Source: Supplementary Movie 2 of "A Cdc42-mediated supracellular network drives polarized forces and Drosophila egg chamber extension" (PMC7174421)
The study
The authors film the follicle cells, a single-layered epithelium around the germline of the Drosophila egg chamber, in dissected live egg chambers. They test how the small GTPase Cdc42 relates to the actin and myosin at the basal side of these cells during the stages when the egg chamber elongates.

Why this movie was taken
It belongs to a set of three comparing basal myosin II over time in a wild-type cell, a cell expressing dominant-negative Cdc42 (Cdc42DN) and a cell expressing dominant-negative Rho1. This is the Cdc42DN case. Confocal view of the basal side. Left panel: CD8 (mCD8-GFP, a membrane marker co-expressed with Cdc42DN in clone cells). Middle: MyoII (MyoII-mCherry, myosin II light chain). Right: merge, CD8 green, MyoII red. The frames do not label which cell is the Cdc42DN cell, and the axis orientation is not given. The printed clock runs from 00:00 to 14:30 (min:s); 30 frames, so about 30 s apart. Scale bar 5 µm.

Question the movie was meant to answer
How do the amount and arrangement of basal myosin II behave over time in a follicle cell expressing Cdc42DN?

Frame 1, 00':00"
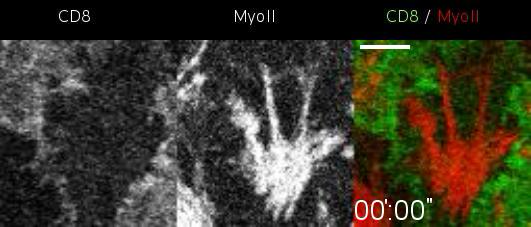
Follicle cells wrap the germline as a single epithelial sheet, their basal sides resting on the basement membrane. In other work on wild-type chambers, each cell carries parallel basal actin bundles, anchored through integrin adhesions and lying across the anterior-posterior axis. Rho1 stays active at the basal junctions, while Rho kinase downstream of it and myosin phosphatase rise and fall over the middle of the base, loading and releasing myosin II in pulses (PMC5865161); this tension helps the egg chamber elongate. Cdc42DN probably blocks Cdc42 activation by tying up its exchange factors. At 30 s intervals over 14.5 min, the movie can test whether myosin still rises and falls, and whether it keeps its arrangement.

At the start, the central cell holds abundant basal myosin II, but not as an even parallel array. MyoII-mCherry fills a dense mass about 5 µm across near one end of the cell, from which thick and thin arms fan out several micrometres, leaving myosin-poor cortex between them. The arms are probably myosin on actin bundles converging on the mass, a pattern suggesting contractility that is strong but poorly distributed. One frame cannot tell a pulse peak from a lasting accumulation. CD8 over this cell is far below that of two neighbours but faintly above that of the myosin-rich, CD8-poor neighbour on another side, so it may express the transgene weakly; the marker alone does not settle its identity.

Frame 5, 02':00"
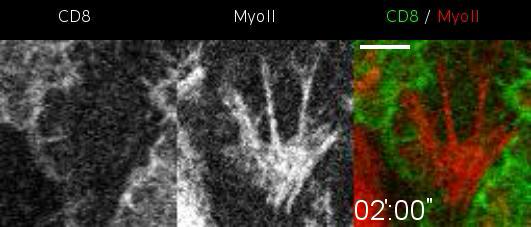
The central cell has begun to lose basal myosin II, so the dense mass was at least partly a pulse peak. During the first minute myosin still spreads locally, sending a short spur sideways from the mass. From 1:00 to 2:00 the signal falls, the spur fades, the thick arm thins, and separate strands become visible inside what had looked solid. Myosin in the CD8-poor neighbour spreads further along its edge over the same period, which argues against bleaching; sharper CD8 outlines suggest a small focus shift that may add to the dimming.

The two thin arms and the convergence point stay almost where they were. Probably Rho kinase activity has dropped and phosphatase is releasing myosin filaments, while the underlying actin bundles remain anchored. If so, the cell's myosin can turn over within minutes but on a misarranged scaffold. Whether this is a full cycle depends on a later recovery.

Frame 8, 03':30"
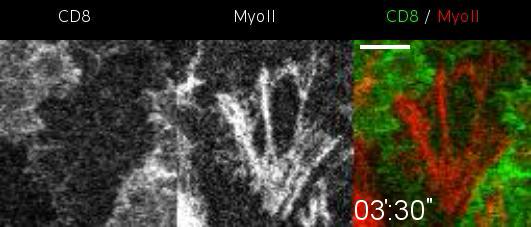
The central cell stops losing basal myosin II at about 2:30 and begins to reload its arms while the hub stays depleted. Until then the loss is general: hub, thick arm and both thin arms all dim. The thick arm, thin and patchy at 2:30, then refills by 3:00 and is bright and compact along its length by 3:30. The neighbouring thin arm also strengthens, whereas the other thin arm stays weak and the hub, opened into separate strands, shows no steady recovery. From 3:00, a curved myosin strand links the far ends of the two thin arms around a myosin-poor patch.

Unequal changes within one cell argue against bleaching or a uniform focus shift as the whole cause, though a brief rise in haze at 2:30 probably deepens that low point. Rho kinase activity is probably rising first on the arms and at the far end, so myosin assembles on some bundles before the hub; sliding of filaments outward along the arms is also possible. The curved strand may be myosin loading onto existing actin between anchored ends. Myosin thus remains dynamic while the fan-shaped arrangement persists.

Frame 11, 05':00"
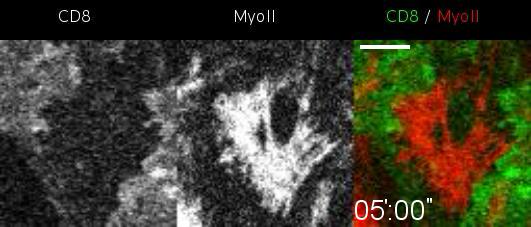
The central cell is entering a second phase of myosin II accumulation, so its basal contractility cycles rather than simply declining. The thick arm, already recovering, keeps widening until MyoII-mCherry fills most of the gap to the neighbouring thin arm, and the hub that was emptied at 3:30 follows, refilling slightly by 4:00 and strongly by 4:30 to 5:00. Short side spurs reappear beside the hub. Myosin in the CD8-poor neighbour shrinks meanwhile, while the CD8-rich neighbour shows no comparable rise, which argues for cell-specific control over a shift in focus.

Probably Rho kinase activity is high again and myosin is assembling on existing bundles. In other work this kinase spreads inward from the junctions, where Rho1 stays steadily active (PMC5865161). The network also seems to contract: the thin arm's far end draws about 1 µm toward the hub, and the myosin-poor patch shortens from roughly 8 to 5.5 µm, although filling at its edges contributes. The curved strand and distant thin arm fade or fragment, so recruitment remains one-sided: the timing recovers, but an even parallel array does not.

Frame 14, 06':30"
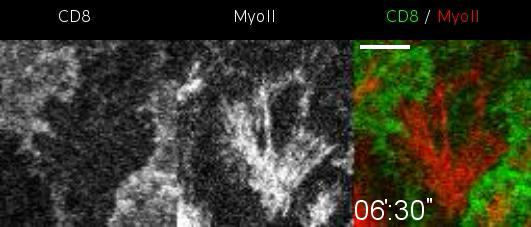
The central cell has passed a second myosin II peak and is relaxing again. MyoII-mCherry stays near its maximum until 5:30, starts to thin at 6:00 and is clearly lower by 6:30: the side spurs fade, the broadened thick arm dims, and separate strands reappear across the fan. With the earlier decline and refilling, this makes one cycle of roughly 4–4.5 min, a several-minute rhythm like that of wild-type pulses. Myosin in the CD8-rich neighbour begins to brighten as this cell dims, so bleaching or focus loss is unlikely to be the main cause.

Probably Rho kinase activity has fallen and phosphatase is releasing myosin filaments. Loss is uneven: the thin arm beside the myosin-poor patch stays sharp, the convergence point keeps more signal than the arm tips, and the curved strand linking the far ends returns from 6:00. The patch lengthens back by about 1 µm, which could be partial recoil or only fading of its rim. Pulsing persists, still on the same fan-shaped scaffold.

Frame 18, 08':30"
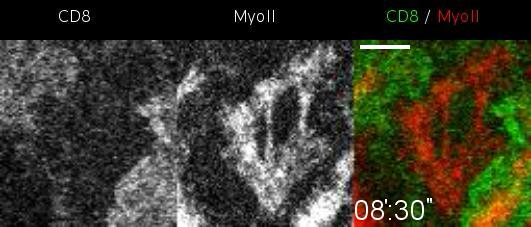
The central cell is starting a third phase of myosin II accumulation, this time at the far side of the fan rather than at the hub. The hub and thick arm keep dimming until about 7:30, while the distant thin arm already strengthens. By 8:00 the curved strand extends about 4 µm past that arm, and by 8:30 it is a broad, patchy band. The thick arm has then also refilled in clumps, but the side arm facing the CD8-rich neighbour has lost its sharp edge bundle.

Rho kinase activity has probably risen first at the far end, loading myosin onto actin there. In other work the kinase enters each pulse from the junctions and precedes myosin by about 1 min (PMC5865161), so a start near a cell edge would fit, but no kinase reporter is present. Transport of myosin along the arms is less likely, since no patch is seen travelling. Myosin in the CD8-rich neighbour rises throughout, both while this cell dims and while it recovers. Slight blurring at 8:30 may exaggerate the band's width. Pulses thus shift position within the cell, and the myosin-poor patch persists.

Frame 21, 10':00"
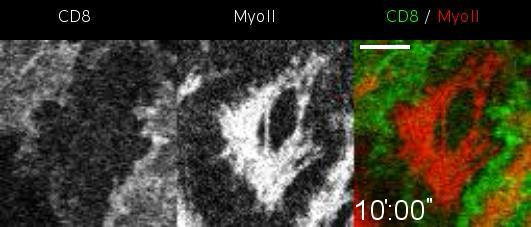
The central cell's third myosin II phase now reaches the hub, so the pulse that began at the far end becomes nearly cell-wide. The hub and thick arm strengthen by 9:00, then brighten steeply through 9:30 to 10:00, merging into one dense mass about 5 min after the previous peak. The narrow gap between the thick arm and neighbouring thin arm fills in from both ends, shortening by about 2–2.5 µm, while the far band narrows. Rho kinase activity has probably spread to or risen later at the hub; arrival of myosin from the far end is less likely, since no moving patch appears.

The side arm facing the CD8-rich neighbour resolves into several strands at 9:00, including its edge bundle, so the loss at 8:30 was probably partly blur. The larger myosin-poor patch keeps its length of about 6 µm, suggesting it lacks actin that can recruit myosin. Myosin in the CD8-rich neighbour draws into a band along the side facing the central cell and stays strong, so the two cells are high together. CD8 remains low over the fan and high in this neighbour, leaving the central cell's Cdc42DN identity unresolved.

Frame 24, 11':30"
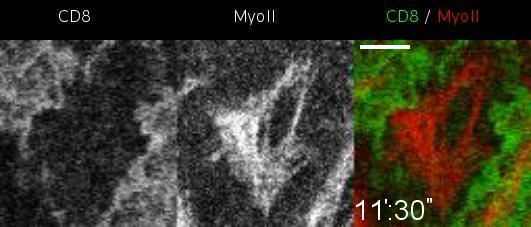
The central cell has passed its third myosin II peak and is relaxing, about 5 min after the previous one. MyoII-mCherry stays high in the dense mass until 10:30, then falls clearly by 11:00 and further by 11:30. Loss is uneven: the convergence point and the side arm facing the CD8-rich neighbour dim early and become grainy, while the part of the mass beside the myosin-poor patch holds its signal longest.

Rho kinase activity has probably fallen, letting phosphatase release myosin filaments faster than the actin beneath is rearranged. At the far end, the thick band resolves into two strands flanking the patch, which opens toward that end; this could be myosin loss or slight recoil. One strand stays sharp and straight, probably a stable bundle under tension.

This time the CD8-rich neighbour dims too, CD8 outlines sharpen and haze rises, so a focus shift probably exaggerates the fall. Pulsing recurs, but the uneven, converging arrangement is not reset.

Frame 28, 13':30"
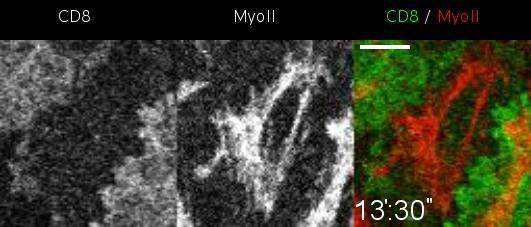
The central cell is redistributing basal myosin II again, much as it did after the previous peak: the hub thins while the far end reloads. By 12:00 the thick far band and the straight thin arm brighten, and both stay strong to 13:00; sharper focus may contribute. The hub meanwhile narrows to a diagonal band and then a compact core, and the side arm facing the CD8-rich neighbour largely clears by 13:30. One exception is a short spur on the hub's other side, toward the CD8-poor neighbour, which by 13:30 carries a bright myosin knob 3–4 µm out.

Rho kinase activity is probably rising locally on the anchored outer bundles while phosphatase strips the hub. The thin arm becomes traceable almost to the convergence point, and the inner strand beside the myosin-poor patch fades or merges into its rim, widening the patch slightly.

Myosin in the CD8-rich neighbour now rises strongly, with a new focus at its edge, and its CD8 border lies about 1.5 µm further toward the central cell. That neighbour's base is probably spreading, continuing a slow advance; a slight change in focal plane could add to it.

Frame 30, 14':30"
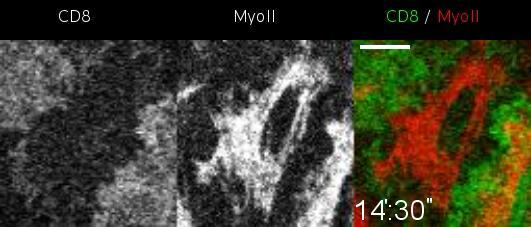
The central cell is entering a fourth phase of myosin II accumulation, about 4–5 min after the last peak. By 14:00 MyoII-mCherry spreads out from the compact hub, and by 14:30 it is again a dense mass, wider at its junction with the thick arm and merged with the base of the side spur. The far band, already bright, strengthens further, and the myosin-poor patch keeps its length of about 6.5 µm, so this pulse again reaches the hub after the far end and again leaves the patch empty.

Rho kinase activity has probably risen again at the hub. Beside the straight thin arm, a faint fragment becomes a parallel strand about 1 µm away, probably myosin loading onto a neighbouring bundle.

The CD8-rich neighbour stays myosin-rich, so the two need not alternate; slight blur may widen the mass. Over 14.5 min, myosin pulses recur while the arms of the original fan merge into a broad mass and a loop around the patch. Attributing this to Cdc42DN remains provisional, because CD8 over this cell is low, though above that of its CD8-poor neighbour.

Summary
Basal myosin II in follicle cells pulls on actin bundles anchored to the basement membrane. In other work, steady Rho1 at the junctions feeds Rho kinase, and the kinase and myosin phosphatase together generate the pulses (PMC5865161); the tension helps elongate the egg chamber. The central cell went through repeated accumulations. MyoII-mCherry was high at 0:00–1:00, had drained generally by 2:30, peaked again at 5:00–5:30 and at 10:00–10:30, and was rising once more at 14:30, so pulses came about 4–5 min apart. Between peaks, myosin did not vanish but reloaded on the outer strands (3:30, 8:30, 13:00). Small focus shifts exaggerate the lows near 2:30 and 11:30.

The arrangement stayed uneven and convergent, but it was slowly remodelled. The separate arms of 0:00–3:30 had become, by 11:30–14:30, a broad mass joined to a loop around a myosin-poor patch, and the side arm facing the CD8-rich neighbour was largely lost. Anchored actin probably gives short-term memory of position; actin itself was not imaged.

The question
The movie answers partly. In the filmed central cell, myosin II rises and falls at a several-minute period and never forms an even parallel array. High (0:00–1:00, 5:00, 10:00, 14:30) and low or redistributed states (2:30–3:30, 7:30, 11:30, 13:30) show this. The companion wild-type cell pulses at a similar pace, peaking near 4:00, 9:00 and 14:00, but as a broad sheet over much of its base. The companion Rho1DN cell shows only sparse thin strands and no clear pulses. If the central cell here expresses Cdc42DN, pulsing and its period survive, unlike after Rho1 inhibition, while the spatial distribution is abnormal. This fits reports that Cdc42 inhibition misaligns the bundles and lowers basal tension (PMC7961075).

The cell's identity is not fully settled. The movie's legend describes a Cdc42DN-expressing cell, and CD8 over the central cell lies above that of its CD8-poor neighbour but far below that of its CD8-rich neighbours; in the Rho1DN movie the expressing cell is plainly CD8-bright. It may be a weak expresser, or a non-expressing cell beside Cdc42DN cells, whose effect also reaches neighbours (PMC7961075). One cell per condition and separately scaled displays prevent comparing amounts.

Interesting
First, the far end strengthened before the hub in all three later accumulations (3:00–4:00 before 5:00; 8:00–8:30 before 10:00; 12:00–13:30 before 14:30). Rho kinase may enter from the junction nearest that end, or each region may have its own timing. Confidence is moderate for the order and low for the cause. Imaging Rho kinase with myosin, plus local optogenetic Rho1 activation, would separate these.

Second, a myosin-poor patch persisted through all pulses, bounded by a loop from about 3:00 and about 6 µm long from 5:00 onward. In the wild-type clip no comparable gap lasts through the peaks. It may lack actin bundles or active Rho kinase. Persistence is fairly certain; the explanation is a guess. Imaging F-actin, integrin adhesions and Rho kinase together would test it.

Third, the CD8-rich neighbour gained myosin almost steadily, without a consistent phase relation to the central cell, and its basal border crept 1.5–4 µm toward the central cell. The convergence point of the fan moved about 1.7 µm away from it, and myosin in the CD8-poor neighbour on the other side dwindled after about 2:00. The neighbours may be pulling or pushing unequally, but slow drift or a tilting focal plane could contribute; confidence in a mechanical cause is low. Tracking the borders of many clone edges, and laser-cutting one cell's bundles while watching the other, would test it.

